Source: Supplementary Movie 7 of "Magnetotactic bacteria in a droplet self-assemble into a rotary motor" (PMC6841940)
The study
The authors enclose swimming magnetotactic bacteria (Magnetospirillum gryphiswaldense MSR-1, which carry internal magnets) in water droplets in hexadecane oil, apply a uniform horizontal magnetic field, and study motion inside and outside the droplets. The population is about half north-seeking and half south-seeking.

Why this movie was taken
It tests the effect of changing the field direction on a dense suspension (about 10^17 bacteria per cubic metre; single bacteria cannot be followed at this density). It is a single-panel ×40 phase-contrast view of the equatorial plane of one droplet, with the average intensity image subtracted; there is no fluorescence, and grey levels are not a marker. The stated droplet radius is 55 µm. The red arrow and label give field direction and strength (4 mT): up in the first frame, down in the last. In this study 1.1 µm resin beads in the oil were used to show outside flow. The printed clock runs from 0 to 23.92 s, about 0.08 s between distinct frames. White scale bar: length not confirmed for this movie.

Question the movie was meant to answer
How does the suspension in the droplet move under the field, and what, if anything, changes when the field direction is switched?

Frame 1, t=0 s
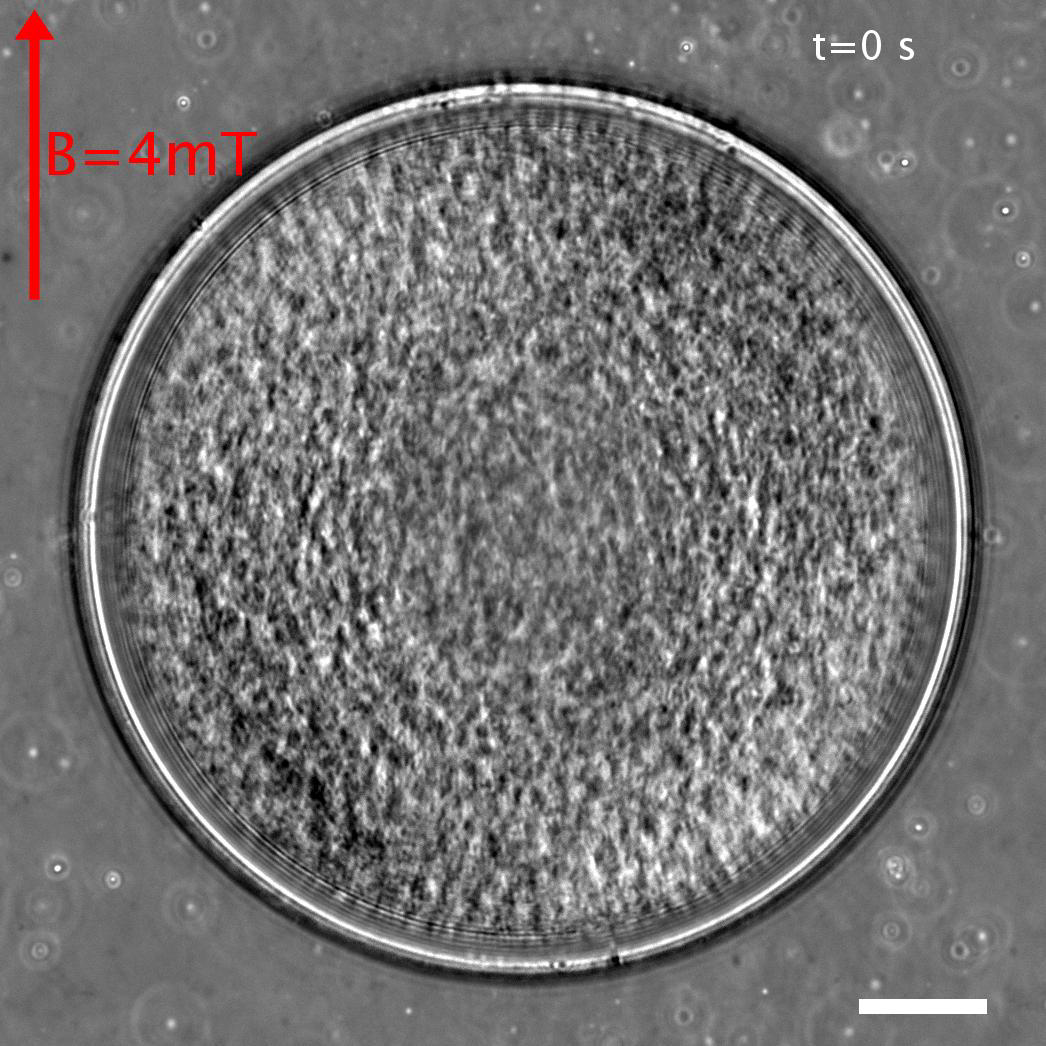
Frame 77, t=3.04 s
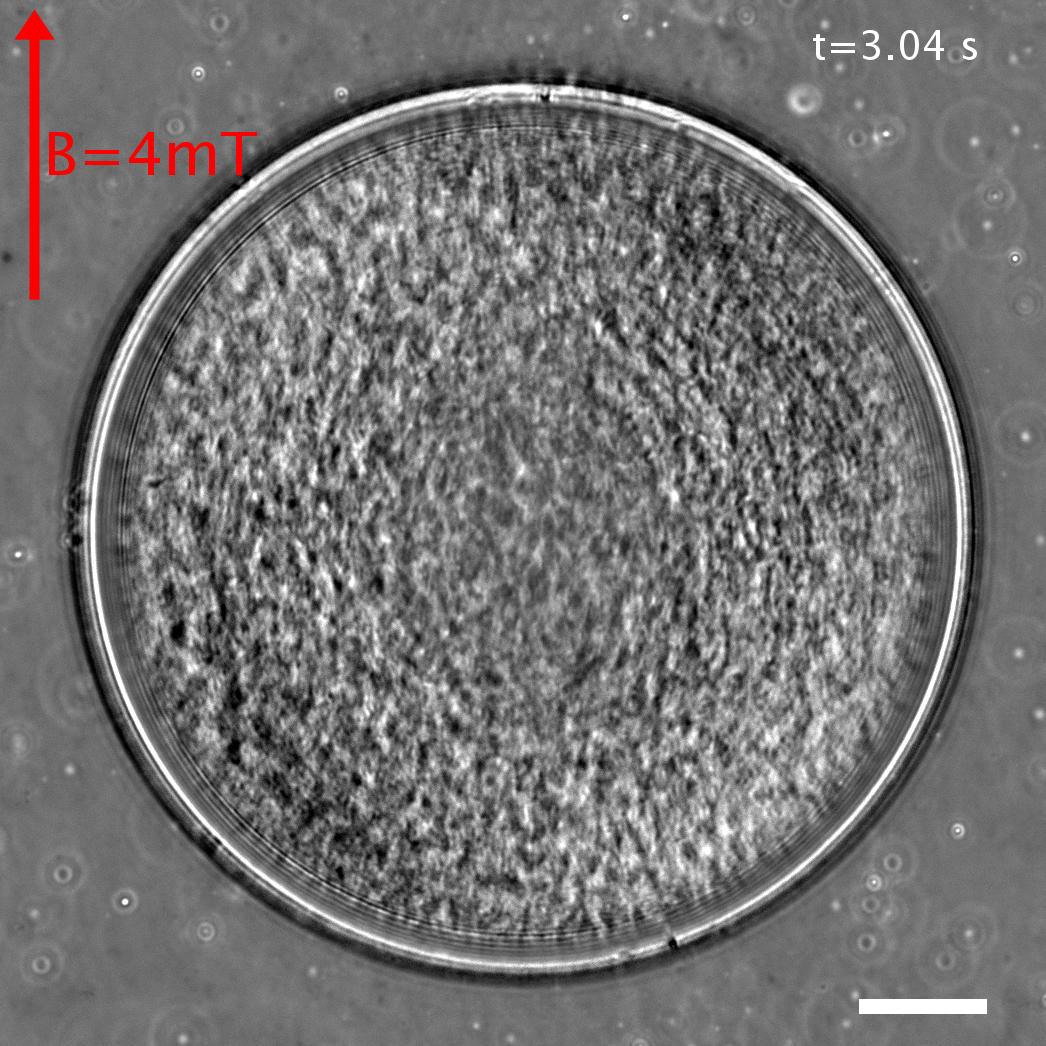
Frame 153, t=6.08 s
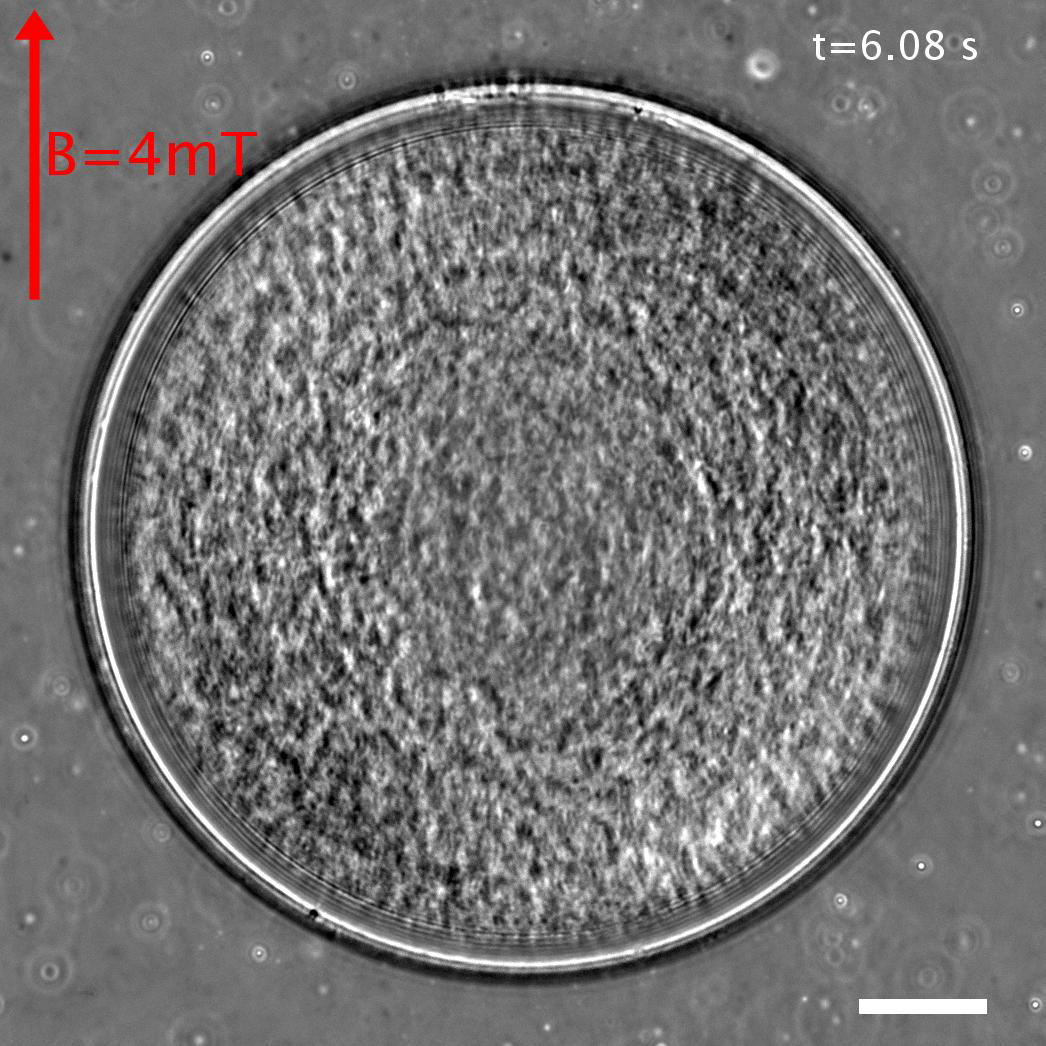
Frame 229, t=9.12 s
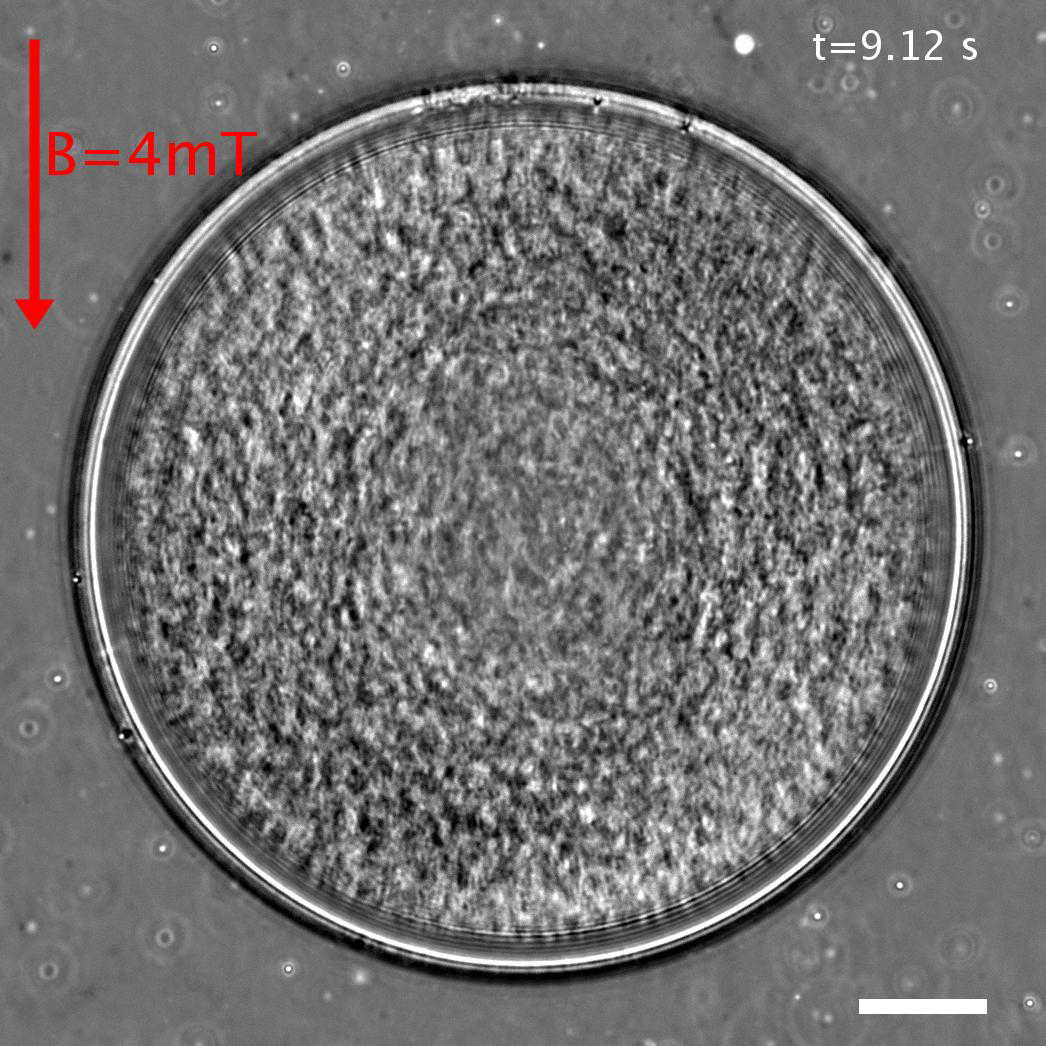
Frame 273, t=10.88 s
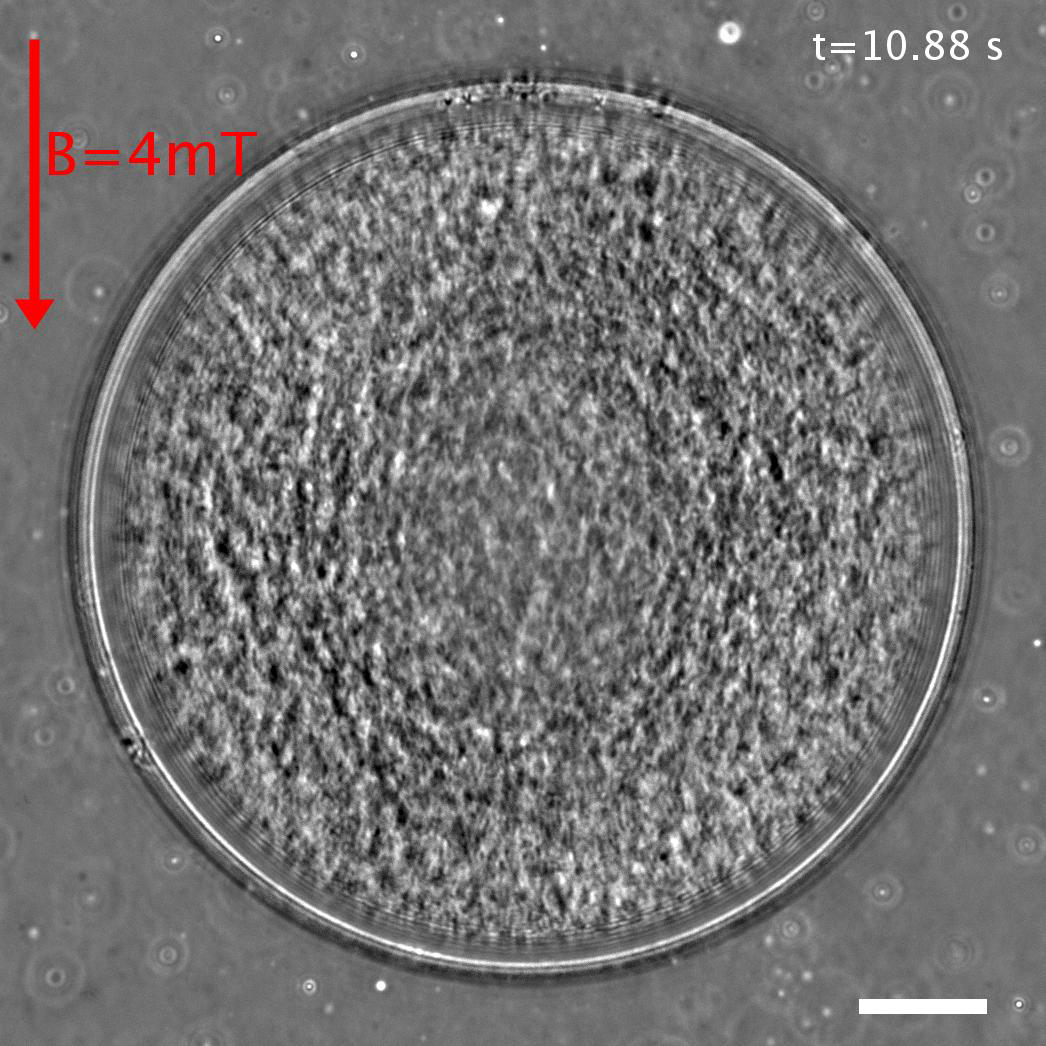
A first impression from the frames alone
The reversed vortex cannot be set by field polarity alone, so the droplet must keep a memory or sense a fixed sideways bias. Seen: circulation is clockwise with the field up and counterclockwise, at equal speed, with it down. Symmetry argument: rotating the whole set-up by 180° about the optical axis turns field-up into field-down but leaves a clockwise vortex clockwise. This holds even with chiral flagella, gravity, a nearby wall, a vertical stray field or unequal north- and south-seekers. A change of sense therefore needs something that does not rotate with the field: where the cells were at the switch (memory), or a fixed in-plane asymmetry such as a stray horizontal field, an oxygen gradient or a neighbouring droplet. Inference: memory is plausible, because north-seekers displaced to the upper right would swim down that side and land at the lower right. The droplet would then be a two-state switch that each reversal toggles.

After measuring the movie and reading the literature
Droplet vortex flips, probably because cells keep places
In one filmed droplet of magnetic bacteria, turning the field round made the whirlpool reverse, most likely because the bacteria started from where they had already piled up; the source paper already gives this explanation, and the test that would prove it has not been shown.

The tests that would prove memory cannot be run on these movies: there is one inversion in one droplet, no second inversion, no long pause and no rotated chamber. What follows is the best reading of that single event.

The observation is confirmed. A droplet packed with magnetic bacteria spins clockwise with the field up (+0.280 rad/s) and counterclockwise with it down (-0.284 rad/s), with mirror-image flow. Equal speed holds for this clip only; in Movie 9, a longer view of the same experiment, the counterclockwise flow weakens later.

The path between the two states matters most. While the field is off the rotation stops and turns weakly counterclockwise (-0.066 rad/s). When the field returns pointing down, the droplet first spins clockwise (+0.157 rad/s), passes zero about 2 s later, and then settles counterclockwise. The sense of flow is therefore not what is remembered. The outer ring reverses before the core. The coarse brightness pattern survives most of the pause and then swaps diagonal, about 0.5 s later than the flow; grey level is not a density marker, so cell relocation is inferred. A sudden rim and focus step falls inside the transition, but consecutive frames still match, so it is not a cut.

The symmetry argument is correct: turning the set-up by 180 degrees reverses the field but not the vortex. It leaves memory, a sideways bias or a fresh random choice. A bias fixing the sense in every droplet conflicts with Movie 1, where 1 of 17 droplets turns counterclockwise under the same field, but a bias acting as a preference, or one peculiar to this droplet, is not excluded, since every onset or constant-field record I saw has the field up. A random choice could give this single result by chance, as 16% of droplets choose counterclockwise; the persistent pattern and ordered transient make it less likely. I put positional memory at about 80%.

That is the source paper's own explanation: cells piled up clockwise of the old poles are counterclockwise of the new ones and produce the opposite torque, provided inversion is faster than reorientation (Fig. 5). It also says droplets of either initial sense reverse, without a count. What I did not find there is the formal symmetry argument, the bias alternative or a toggle test. The backspin is in its data but not discussed in what I read. The result is sound but ordinary: a useful argument for a mechanism already in print.

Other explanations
1. Fixed in-plane bias making sense follow polarity: about 10%. For: this one inversion cannot exclude it, nor can a droplet-specific bias be excluded; every onset or constant-field record I saw (Movies 1, 4, 5; Figs 1, 2, 5) has the field up, so the 84% CW preference could in part be a sideways bias. Against: 1 of 17 droplets in Movie 1 is CCW under the same field, so no uniform bias fixes the sense in all; the paper says droplets of either initial sense reverse. A uniform bias as a mere preference is not excluded.
2. Fresh random choice after the pause: about 8%. For: 16% choose CCW, so one CCW outcome is possible by chance. Against: pattern persists through most of the pause; an ordered CW transient precedes reversal, whereas Movie 4 (n=1), starting from zero field, rises without an opposite phase.
3. Polarity with chirality, gravity, wall or unequal seekers only: about 1%, excluded by symmetry.
4. Artefact (flip, splice): about 1%. Against: lowest consecutive interior correlation is 0.431, at field-off frames 190-191; mirrored next frames give at most 0.04.

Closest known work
PMC6841940 (opened; source and nearest): same movie, same memory mechanism. Left as new: only the explicit symmetry argument and the toggle and bias tests it suggests. PMC11929451 (opened, passages): bacterial vortices in wells reverse spontaneously by mode coupling, no magnetic field; symmetric top and bottom surfaces remove CW bias. PMC7419309 (opened, passages): magnetotactic convection with field perpendicular to walls; no vortex-sense reversal in passages read. PMC5095218 (abstract only): semen in an annulus turns CW or CCW unpredictably; no field. PMC10313172 (abstract only): magnetic Quincke rollers, no matching inversion seen.

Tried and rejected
Movie 9 as a repeat: rejected, same experiment. Sense of flow as the memory: rejected by stop, backspin and CW transient. Splice or flip: rejected. Rim kymograph for surface speed: mixed slopes and a step at frame 256, not used. Rigid carriage of the brightness pattern: not supported, it fades and reappears on the other diagonal (inference). Later literature on the reversal: none found in openly licensed papers. Corrected from my first version: 'near-identical last frames' (wrong) and 'gradual' focus change (there is a step).

